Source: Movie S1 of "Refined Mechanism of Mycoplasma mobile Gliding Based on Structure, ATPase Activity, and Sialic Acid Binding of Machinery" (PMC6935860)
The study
The authors study Mycoplasma mobile, a small fish-pathogenic bacterium without a peptidoglycan layer that has a membrane protrusion at one pole. They use electron cryotomography, ATPase assays and binding assays to examine the protein machinery with which the cells interact with solid surfaces carrying sialylated oligosaccharides.

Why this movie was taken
It introduces the behaviour of whole cells before the machinery is taken apart. The strain is the P476R gli521 mutant, used throughout the study, which binds sialylated oligosaccharides more tightly than wild type. There is one panel, phase contrast, with no fluorescent marker; the cells appear dark on a grey background. No drug or other treatment is mentioned for this movie. The clock at lower left runs from 0.00 to 9.95 (no unit is printed; taken as seconds, about 0.05 s per frame, since the movie is in real time). The horizontal edge of the field is 80 µm (about 0.13 µm per pixel).

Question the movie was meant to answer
How do individual cells behave on the surface over about 10 s; does their position change, and if so how fast and in what direction relative to their shape?

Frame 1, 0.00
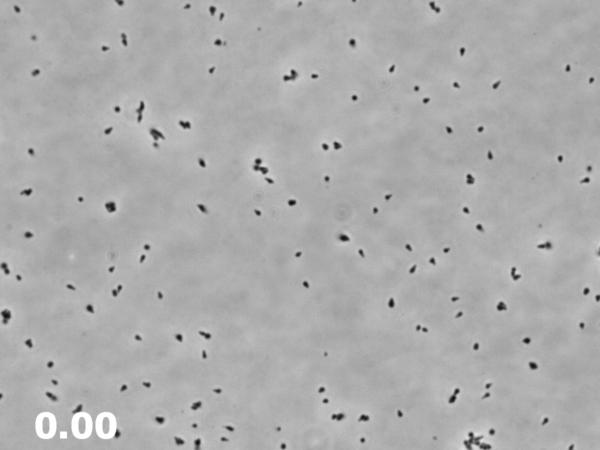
Each *Mycoplasma mobile* cell is a wall-less bacterium about 1 µm long, with a membrane protrusion at one pole that carries its gliding machinery. From other work, large surface proteins serve as legs (Gli349) and force transmitters (Gli521). Internal motors related to F-type ATPases are thought to drive them with ATP. The legs catch sialylated oligosaccharides on the surface, pull and let go, and so carry the cell forward, protrusion first, at a few µm per second, without flagella or pili. The P476R change in Gli521 makes these cells hold sialylated sugars more tightly; whether the legs still release fast enough for travel is what this recording can show.

At time zero the population is mostly dispersed single cells, with some pairs and a few clumps. Nearly all are sharp in one focal plane, as expected if they are attached to the surface; a few faint, blurred ones probably lie off it. Many cells taper toward one end, probably the protrusion, and their long axes point in many directions, so no shared orientation, as from flow, is evident. Rounder outlines may be cells seen nearly end-on or simply less elongated. One still cannot tell gliding cells from stationary ones; movement along each cell's own axis would be the sign of gliding.

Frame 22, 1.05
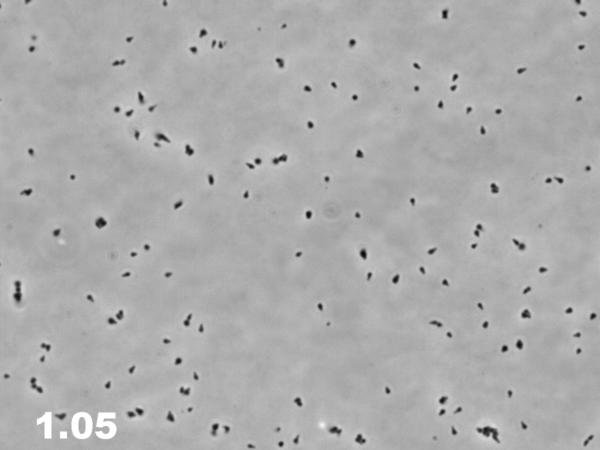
Most cells are now clearly gliding. Many travel roughly 2.5–4 µm in this first second, or several cell lengths, at a fairly even pace. Neighbours head in different directions while a minority stay in place, so neither flow nor stage drift explains the movement, and such persistent paths do not look like Brownian jitter. Where the taper is clear, the narrow end generally leads, which fits the protrusion pulling the cell. Despite the tighter sugar binding of the P476R mutant, its legs must therefore release fast enough for sustained travel. Probably many legs step out of phase, so some hold the surface while others let go.

The gliders share a sense of turning: of about fifty isolated single cells, nearly forty curve clockwise as viewed and only five the other way, with the long axis swinging along with the path. That points to a handed machinery more than to chance unevenness of pull. In other work *M. mobile* drifts to one side by about 8.5° per µm, possibly because its internal motor chains lie about 4.6° off the cell axis (PMC8262943). Some groups separate as members glide apart, while others form where paths meet, so at least some clumps are transient encounters. The stationary cells may be firmly stuck or have inactive machinery; this movie cannot distinguish these.

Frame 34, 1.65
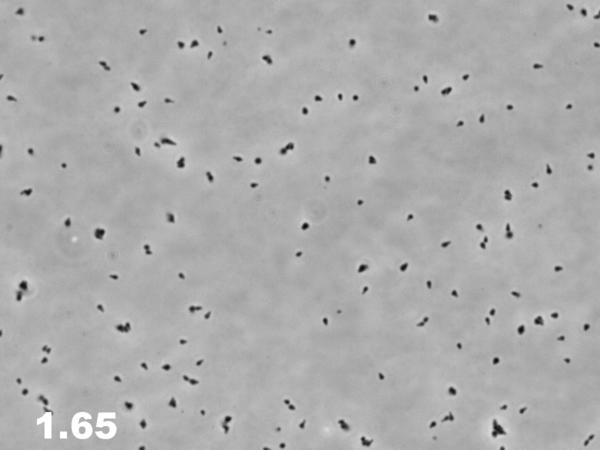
The gliding cells keep up their pace, and what stands out now is steering and how groups behave. Many free cells cover about 2 µm in 0.6 s, or roughly 3–3.5 µm/s, with no obvious pauses, so binding and release by their legs still balance in this tight-binding mutant. The turning bias persists: about two-thirds of isolated single cells bend clockwise, most others run nearly straight, and only about one in twenty bends the other way. Because the cells head in all directions yet turn the same way, a handed asymmetry of the machinery fits better than flow or uneven pull that differs at random between cells.

Groups act as sums of their members' pulls. One pair pivots through tens of degrees as it advances, and the chain by the left edge folds up and swings over with little net travel, probably because its cells pull against each other. Another chain comes apart. One glider runs up against a stationary cell, which does not visibly shift. Several isolated cells have stayed put, so their arrest lasts longer than a brief pause.

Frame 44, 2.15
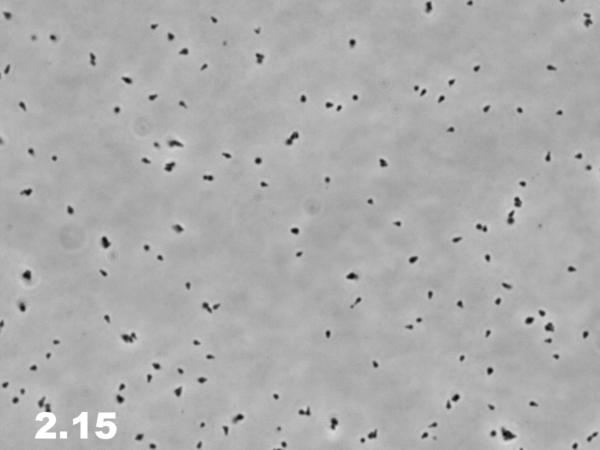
Contacts between cells are breaking up as fast as they form, because every member keeps gliding on its own heading. Beside the left edge, the group that had been swinging with little net travel splits, its two parts moving apart in opposite directions by over 1 µm each. That supports the guess that its members were pulling against each other. A pair toward the upper right parts the same way, and a trio at lower left scatters. These cells probably stick to each other only weakly compared with the force the legs deliver through the surface.

In another pair, one cell glides about 2 µm away while its partner stays put, so motion and arrest differ between touching neighbours under the same local conditions. Some compact clumps travel as units at roughly 2–3 µm/s, close to free cells, so their members probably pull in compatible directions. Several isolated cells remain stationary, and the steady pace elsewhere still argues against their mutant legs being generally slow to release.

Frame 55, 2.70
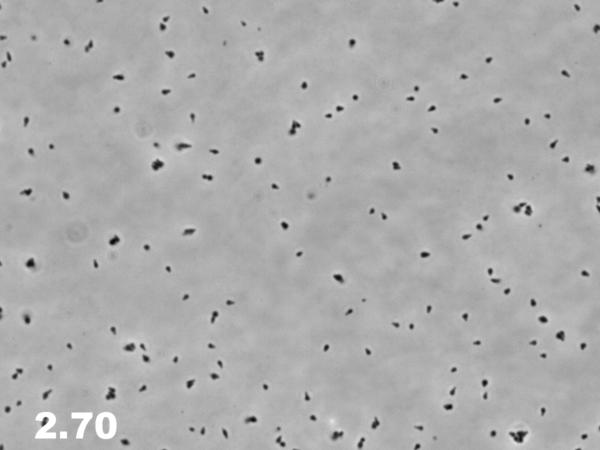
The gliding machinery keeps a steady output, and what varies is how pulls combine when cells meet. Two meetings now make groups rather than break them. At upper left, a lone cell and a pair converge nearly head-on, then pack into one compact group that barely advances once joined, as expected if their legs pull against each other through the surface. On the right, two neighbouring pairs run together, and their upright line swings into a broad, roughly horizontal cluster.

At lower left, one clump turns its long axis steadily through roughly 90° in 0.55 s while its centre shifts only about 1 µm. Its members probably pull off-centre, producing torque as well as travel. Nearby, one cell draws away from a clump, so contacts can still be undone.

Free cells still cover about 1.5–2 µm, near 3 µm/s. The same isolated cells remain fixed, one now left well behind by its former neighbour, so arrest has lasted across several intervals and looks cell-specific.

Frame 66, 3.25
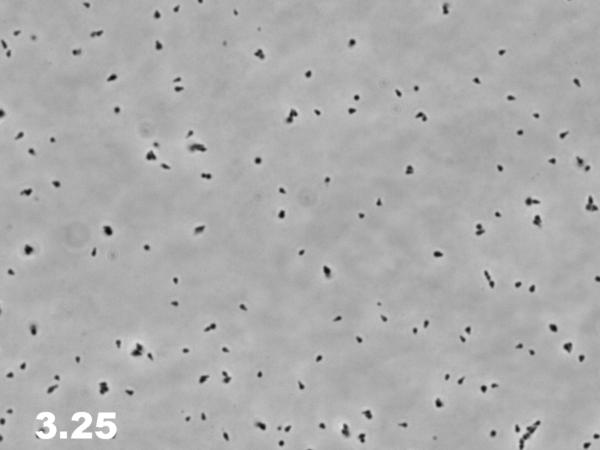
The cells' contacts keep being remade while each gliding machine runs on, with free cells still covering about 1.5–2 µm, near 3–3.5 µm/s. The broad cluster on the right, newly formed in the last interval, has already split into two groups. At lower left, a clump gliding into two cells takes on one while the other slips past and emerges beyond it. Such brief associations favour collisions between independently pulling cells over lasting aggregation.

At bottom right, a compact group draws out into a slanting line, roughly 4 µm long once an incoming glider has met its upper end. Its members probably pull in different directions while still touching, which qualifies the idea of uniformly weak contacts: some hold, at least briefly, under load. On the left, a small clump swings its axis through nearly a right angle while advancing about 1.5 µm, again suggesting off-centre pull.

Most familiar isolated cells remain fixed, as does one elongated pair near the left edge, so arrest also affects some joined cells. One isolated cell near the centre, immobile until now, begins to creep, moving about 0.3–0.4 µm with no other cell near it, so its hold on the surface is starting to give.

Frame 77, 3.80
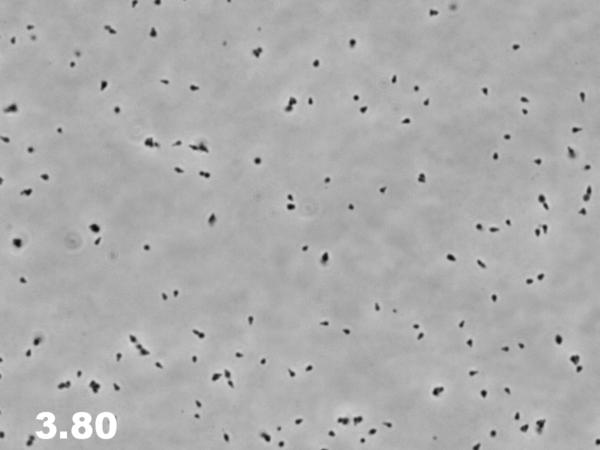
The gliding cells hold their pace (most cover about 1.6–2 µm, near 3–3.5 µm/s), and one arrested cell now joins them. The isolated cell near the centre that had begun to creep leaves its place, averaging about 1.7 µm/s over the last quarter second, with no neighbour within about 3 µm. Its machinery was therefore intact and its arrest reversible; perhaps a few legs that had failed to let go finally did.

Groups unfold along opposing headings. At right, the slanting pair splits end to end, each part gliding away from the other by about 1.7 µm, so neither seems to slow the other. At lower left, a compact clump opens steadily into a chain roughly 3.5 µm long while its centre barely moves. Its end cells are probably pulling outward while contacts in between still hold, though cells sliding past one another would look similar. Opening reverses too: the bottom-right line drawn out earlier has gathered into a compact group with a smaller one beside it.

Proximity alone does not redirect cells: left of centre, two single cells approach and draw level about 1.5 µm apart without visibly joining. The other familiar isolated cells and the elongated pair near the left edge remain fixed.

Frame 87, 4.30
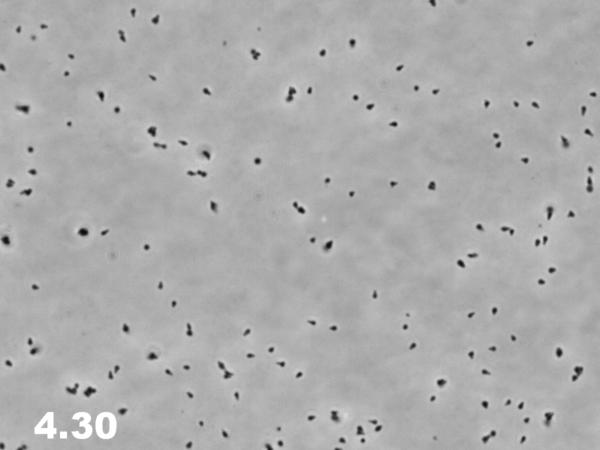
The lower-left chain that had been opening now breaks, and its two parts glide off in opposite directions by about 1.7 µm each, close to the pace of free cells. This strengthens the view that its ends were pulling outward, with the contacts yielding before the gliding machinery stalled. The break comes within the first 0.1 s, so these contacts seem to hold load only briefly.

The two single cells left of centre complete their pass, one heading up and the other down. They end about 3 µm apart with no obvious deflection, so nearby gliders need not attract or steer each other. Farther left, a lone cell and a blurred group touch and slip past, exchanging places along the surface.

Two cells above the middle of the field close up into a pair that tilts as it moves, so meetings still make groups. Near upper left, a blurred cell sharpens into focus at about 4.1 and begins to move, probably as its legs catch the surface. The cell near the centre that had freed itself now glides at about 3 µm/s, so release restores normal travel; the other isolated cells and the left-edge pair remain fixed.

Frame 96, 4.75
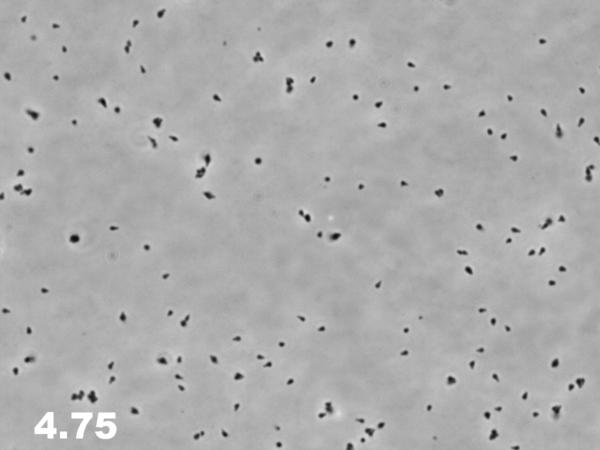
The gliding cells pass closely in opposite directions without holding on, so their legs overcome any brief cell-to-cell sticking. At lower left, two cells come side by side within about 0.15 s, then slide past each other and finish roughly 2 µm apart. Right of centre, two neighbours also end up well separated, each having covered about 1.5 µm. The lower-left clump near the middle of the population splits similarly, its parts retreating in opposite directions.

Alignment gives the opposite outcome: an end-to-end pair near the centre glides along its own axis at nearly 3 µm/s, not far below the 3–3.5 µm/s of free cells. Its members probably pull the same way, adding drag and thrust together.

At the left edge, a small group glides into the fixed elongated pair, which does not visibly shift. That favours firm anchorage over mere lack of propulsion, though the push may be weak. The isolated fixed cells also stay put.

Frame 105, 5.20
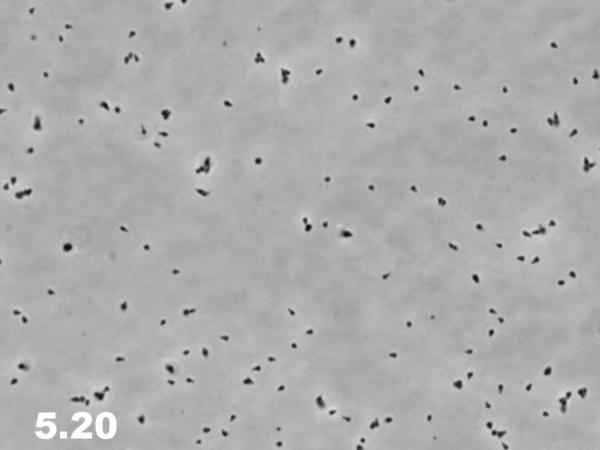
The gliding cells work far below their load limit, so body size costs them little speed. A large, dark, rounded body left of centre (an enlarged cell or tight clump) travels about 1.5 µm, near 3.2 µm/s, matching small free cells. In other work, gliding stalls only at tens of piconewtons, far above the fluid drag at this speed, so leg stepping rather than drag probably sets the pace.

Meetings again recombine cells. At lower left, two neighbours part: one swings clockwise toward the horizontal, while the other glides down onto a clump. That clump briefly touches an adjoining chain before a gap reopens. At upper left, a pair and a single cell approach from opposite sides and end up as a close trio.

At the left edge, the group that met the fixed pair rearranges and one cell leaves, while the pair's inner end stays put, consistent with anchorage. The familiar isolated cells remain stationary.

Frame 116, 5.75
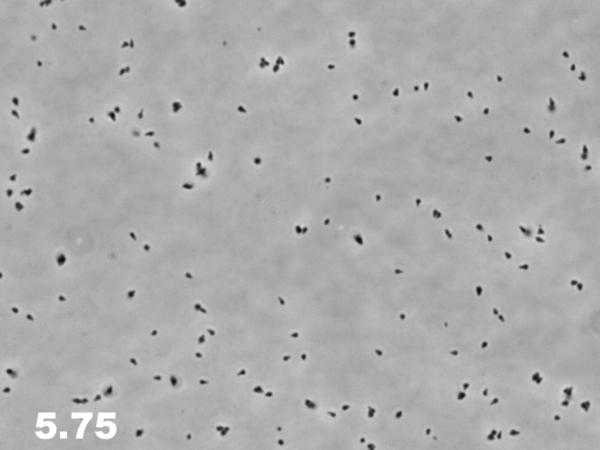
The gliders keep running at their usual pace, and several groups now unload members as each cell follows its own heading. At upper right, two joined cells slide apart in opposite directions, about 2 µm each. Left of centre, a clump first packs together and swings, then opens; one member leaves only in the last 0.2 s or so, while the rest barely advance. Release probably comes when that cell's pull is no longer opposed by its neighbours.

Gliders also draw up beside stationary cells without shifting them or slowing. At the top, one covers nearly 2 µm at about 3.4 µm/s and is sliding past a cell that holds its place, so the surface there still offers sugars that legs can use. Near the centre, the isolated cell that had freed itself earlier does the reverse: it slows after about 5.25 and is still by about 5.5, with no other cell within roughly 2.5 µm. Arrest can therefore come and go in one cell, perhaps as some legs fail for a while to let go. At the left edge, another cell leaves the fixed pair, whose inner end still holds.

The large dark body continues at about 3.3 µm/s, again matching small cells.

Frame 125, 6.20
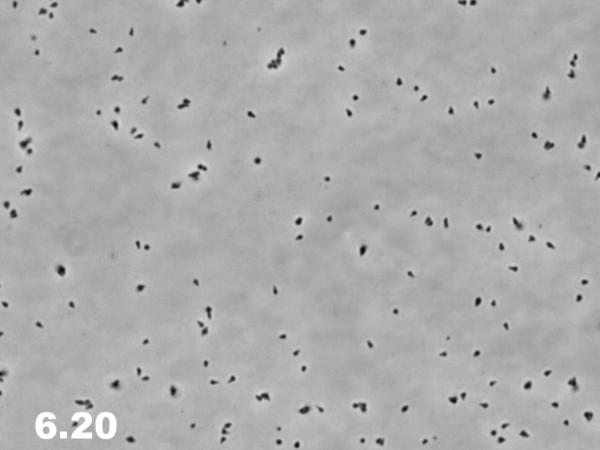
The cells keep one-way gliding while their contacts form and dissolve, and several joined cells now part along opposite headings. At lower right, a compact clump splits at once, its halves ending about 3 µm apart. Just above, an end-to-end pair draws apart along its common axis at roughly 2.5 µm/s per cell, probably because the protrusions point away from each other. At the right edge, two neighbours instead slide around each other, each covering about 1.5 µm. At upper left of centre the reverse happens: two small groups meet within about 0.2 s and stay packed as one slanting chain.

The isolated cell that had halted near the centre sets off again at about 6.0, untouched, and reaches about 2.6 µm/s after roughly half a second at rest. A stop that begins and ends without contact probably reflects the cell's own hold on the surface, such as legs that release late. The glider near the top clears the fixed cell beside it at about 3.4 µm/s and leaves it in place, so legs next to a stationary cell still catch and release normally. The other familiar isolated cells also remain fixed.

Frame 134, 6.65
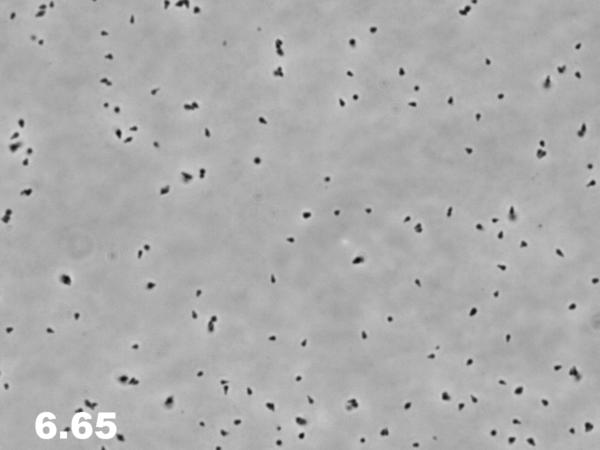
The cells keep gliding protrusion-first and swapping partners. Two tapered bodies on the right show the polarity especially clearly: each moves about 1.5 µm behind its narrow end (near 3.5 µm/s), and one swings its axis upright as it turns. A larger dark body near the centre swings from steep to nearly horizontal while still travelling at about 3 µm/s, so steering costs it little speed.

The slanting chain at upper left of centre, which had just packed together, pulls into two groups about 3.4 µm apart, so that union was brief. The trio at upper right disperses into single cells. At lower left, one cell of a V-shaped group leaves upward while its neighbour joins the remaining part, and nearby a dark body and a pair glide together and touch. Probably each cell's own heading decides its partner.

One glider passes close beside a familiar stationary cell at about 3 µm/s without stopping or dislodging it, again pointing to cell-specific arrest; the other isolated fixed cells hold.

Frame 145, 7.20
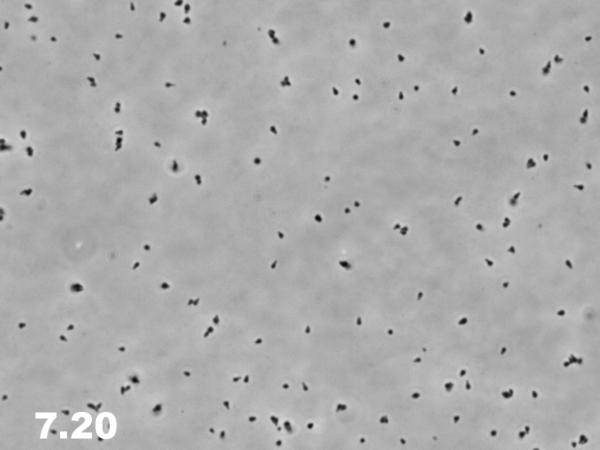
The gliders run on at the same pace, and this interval shows what their pull does to cells that hold still: apparently nothing. At upper left one glider slides up against a stationary cell, and by the left edge another packs against a second; neither target visibly shifts. Farther down, a glider beside another fixed cell draws away at about 3 µm/s, leaving it in place. These cells are probably anchored, and contact neither frees them nor arrests the passer-by.

Left of centre, two lone cells approach almost head-on, closing about 3 µm in 0.45 s, and end side by side, with no sign that either slowed beforehand. A single cell and a pair likewise converge into a trio. At lower left, the dark body and pair that had touched slide past each other and separate.

A broad tapered body swings its axis upright while advancing about 2 µm, narrow end leading (near 3.6 µm/s), so steering again costs little speed.

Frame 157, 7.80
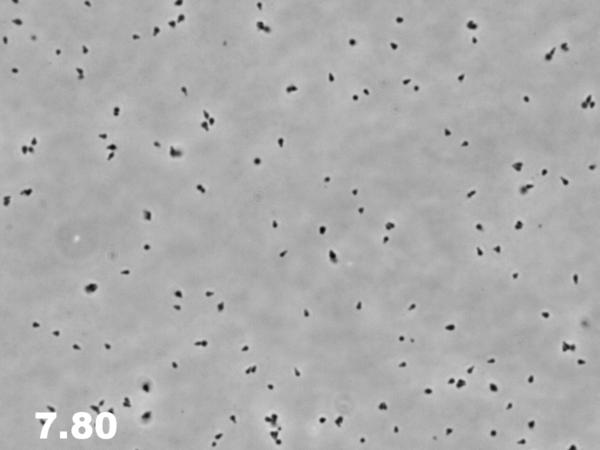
The cells keep parting whenever their headings disagree, and none that can be followed clearly backs up, which fits legs that pull only toward the protrusion. Left of centre, a joined pair separates within about 0.15 s and its members glide off along nearly the same line, about 1.8–2 µm each, ending roughly 4.4 µm apart. Both sustain roughly 3 µm/s or more, so separation leaves no lasting effect on leg stepping. At lower right, a chain sheds one cell while the rest stay packed.

Opposed headings also bring cells together: near the right edge, an end-to-end pair and a single cell meet within about 0.3 s and remain a trio. On the right, a tapered body tilts its axis while covering about 2 µm, again steering at nearly full speed.

One glider passes close beside a fixed cell at about 3.4 µm/s without shifting it. The other familiar isolated cells and the left-edge pair also hold, so their arrest has lasted most of the recording.

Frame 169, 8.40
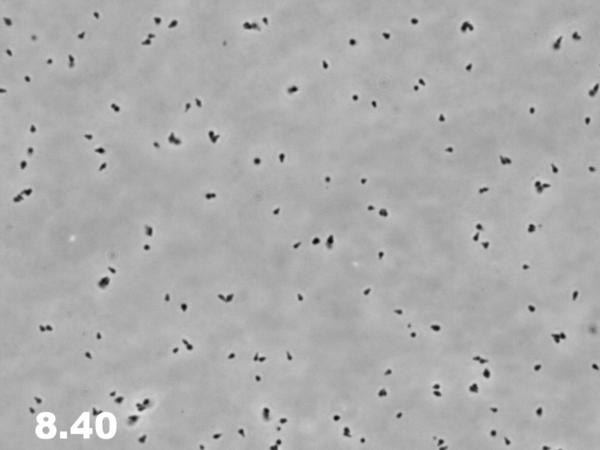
The gliding cells show most plainly here how opposed pulls can cancel. At lower left, two single cells approach nearly head-on, each covering about 1 µm, meet within roughly 0.3 s and then barely advance as a pair. Left of centre, two more meet the same way at about 8.25 and stay joined in a V. Their legs probably keep working but push the bodies against each other, so this halt need not mean the machinery has switched off.

Elsewhere, a very small, faint body right of centre, about a quarter of the usual cell outline, touches a normal cell and glides on along its clockwise curve at about 3.5 µm/s. It is perhaps a detached protrusion that retains legs and motors, like the similarly small gliding heads filmed in the same study; with the large body left of centre at about 3.1 µm/s, it suggests that size has only a small effect on speed.

On the right, two tapered gliders converge on a fixed cell without shifting it, one travelling about 2 µm narrow end first. Near upper left, a trio sheds one cell upward while the remaining pair heads the opposite way. The familiar isolated cells still hold.

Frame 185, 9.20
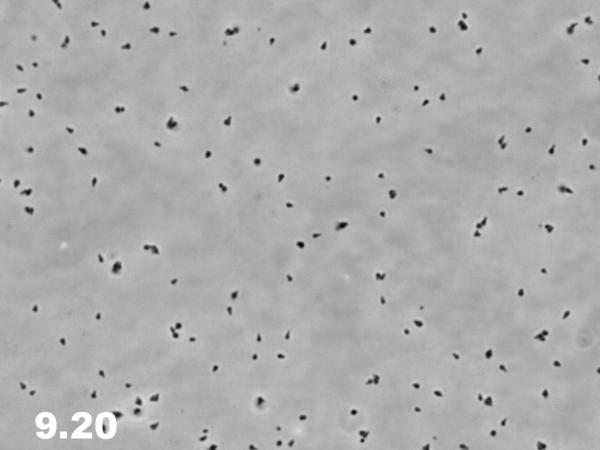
The head-on pairs show that their halts were mechanical. The lower-left pair rotates and its members have slid past each other by about 8.5, after only some 0.4 s of stalling; both are again at roughly 3–3.5 µm/s and end more than 5 µm apart. The pair left of centre stays joined for about 0.85 s, pivoting as a unit, and slips past only in the last 0.2 s or so, ending just over 2 µm apart. Their legs had probably been pulling all along, and rotation turned opposed pulls into a route past.

Other cells also get by without stalling. At lower right, two joined cells part sideways while a larger tapered body glides up between them, brushing one and still covering about 2.7 µm (near 3.3 µm/s). Just below, a cell meets a clump and works around to its other side. Right of centre, two singles meet nearly head-on after gliding about 2.8 µm each.

One glider does arrest. At lower right of centre, two cells brush past each other; one leaves at about 3.3 µm/s, but the other, which arrived at over 2 µm/s, stops at about 8.5 and is still motionless long after its neighbour has gone. With nothing left to push against, it is probably held by its own legs. The familiar isolated cells remain fixed.

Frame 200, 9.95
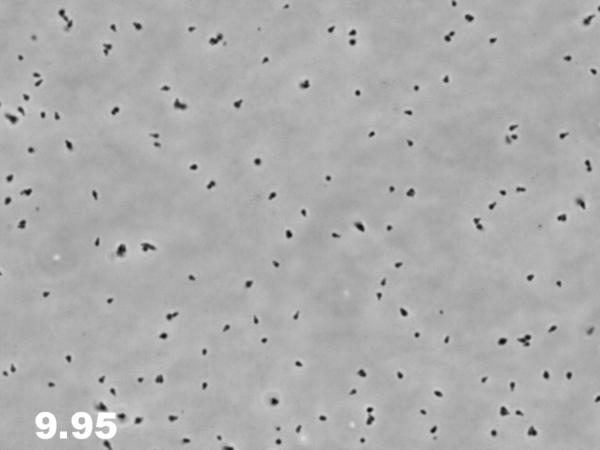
The gliding cells finish the recording at their starting pace. Right of centre, a cell just freed from a pair meets a lone cell nearly head-on at about 9.60; they separate within 0.2 s and have almost swapped places. Each averages about 3.3–3.6 µm/s across the encounter, and passing is likelier than rebound, since no tracked glider has backed up.

The shared turn is still there: isolated single cells curving clockwise outnumber the opposite by almost five to one, and at lower right one tapered cell swings from upright to nearly horizontal at about 3 µm/s. In other work, *M. mobile* turns about 8.5° per µm, to the left, possibly because its motor chains tilt from the cell axis or its motor particles move sideways (PMC8262943). Whether the clockwise turn here is that same leftward one depends on the side from which the cells were viewed. Nearby, a compact trio glides as a unit at about 3.3 µm/s.

Arrest proves changeable. Most fixed cells hold, including one newly joined by a glider, but one cell at upper right of centre, fixed until now, shifts about half a micrometre, mostly in the last quarter second, untouched. At lower right of centre, the glider that arrested stays still, and a lone one near it slows from about 3.5 to 1 µm/s. Over 10 s, tighter sugar binding has not prevented fast, sustained, protrusion-first travel, though without wild type its cost cannot be judged.

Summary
*Mycoplasma mobile* cells glide on sialylated sugars. From other work, surface legs catch, pull and release these sugars, driven by internal ATP-using motors. Most cells were gliding by 1.05, and free cells held a median near 3.3 µm/s to 9.95, within the 2.0–4.5 µm/s known for the species (PMC4937208). The tight-binding P476R legs must therefore release fast enough for sustained travel.

Free cells mostly curved clockwise as viewed, by about 11° per µm; roughly four in five curved this way. When cells met, their pulls seemed to combine. Aligned pairs travelled together (4.75), whereas opposed cells pivoted, stretched into chains or parted (2.15–4.30). Two head-on pairs nearly halted (8.10–9.10), then rotated and slid past, so their halts were probably mechanical.

A minority, about fifteen cells, stayed essentially in place throughout while neighbours passed or touched them. Arrest was not always permanent: one lone cell near the centre, still until about 2.5, was gliding near 3 µm/s by 4.0, halted at about 5.5 and set off again at 6.0. One glider stopped at about 8.5 and stayed, and one fixed cell began to shift near 9.9.

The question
The movie clearly answers whether cells move and how fast, and mostly answers direction. Most cells change position, travelling at about 3–3.5 µm/s, or several cell lengths per second. Different headings among neighbours, with fixed cells between them, rule out flow or stage drift (0.00 to 1.05; 2.70 to 9.95).

Where the shape is clear, cells move along their long axis, usually within about 10° of it, and nearly always narrow end first (6.65, 7.20, 8.40); no free glider clearly reversed. Paths bend with a common handedness. That the narrow end is the protrusion is likely but unlabelled, and many cells look too round to judge. Without wild type, the movie cannot show what tighter binding costs, nor reveal the leg mechanism.

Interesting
1. Arrest can be long-lasting or brief, and can start and end in an isolated cell (3.25–6.20). Legs that release late are my best guess, which would suit a tight-binding mutant; cells that never moved may instead be dead or firmly stuck. I am confident of the stops and starts, not their cause. Comparing stop frequency with wild type, or adding free sialyllactose, would test it.

2. The shared turn suggests handed machinery. Other work reports about 8.5° per µm to the left and motor chains tilted about 4.6° from the cell axis (PMC8262943). I am confident of the bias as viewed, but the viewing side is not given, so its true handedness is open. Filming both surfaces of the chamber would settle it.

3. Size has only a small effect on speed: the tiniest bodies ran at about 3.7–3.8 µm/s, typical cells at 3.3 and the largest bodies or clumps near 3.1. Leg stepping rather than drag may set the pace, though clumps also pull against themselves. I am moderately sure; added viscosity or attached beads would test it.

4. Meeting cells mostly separate without reversing, so they may lack a contact response and simply add their pulls. Passing rather than rebound is likely but not certain. Labelling the protrusion and tracking many collisions faster would decide.

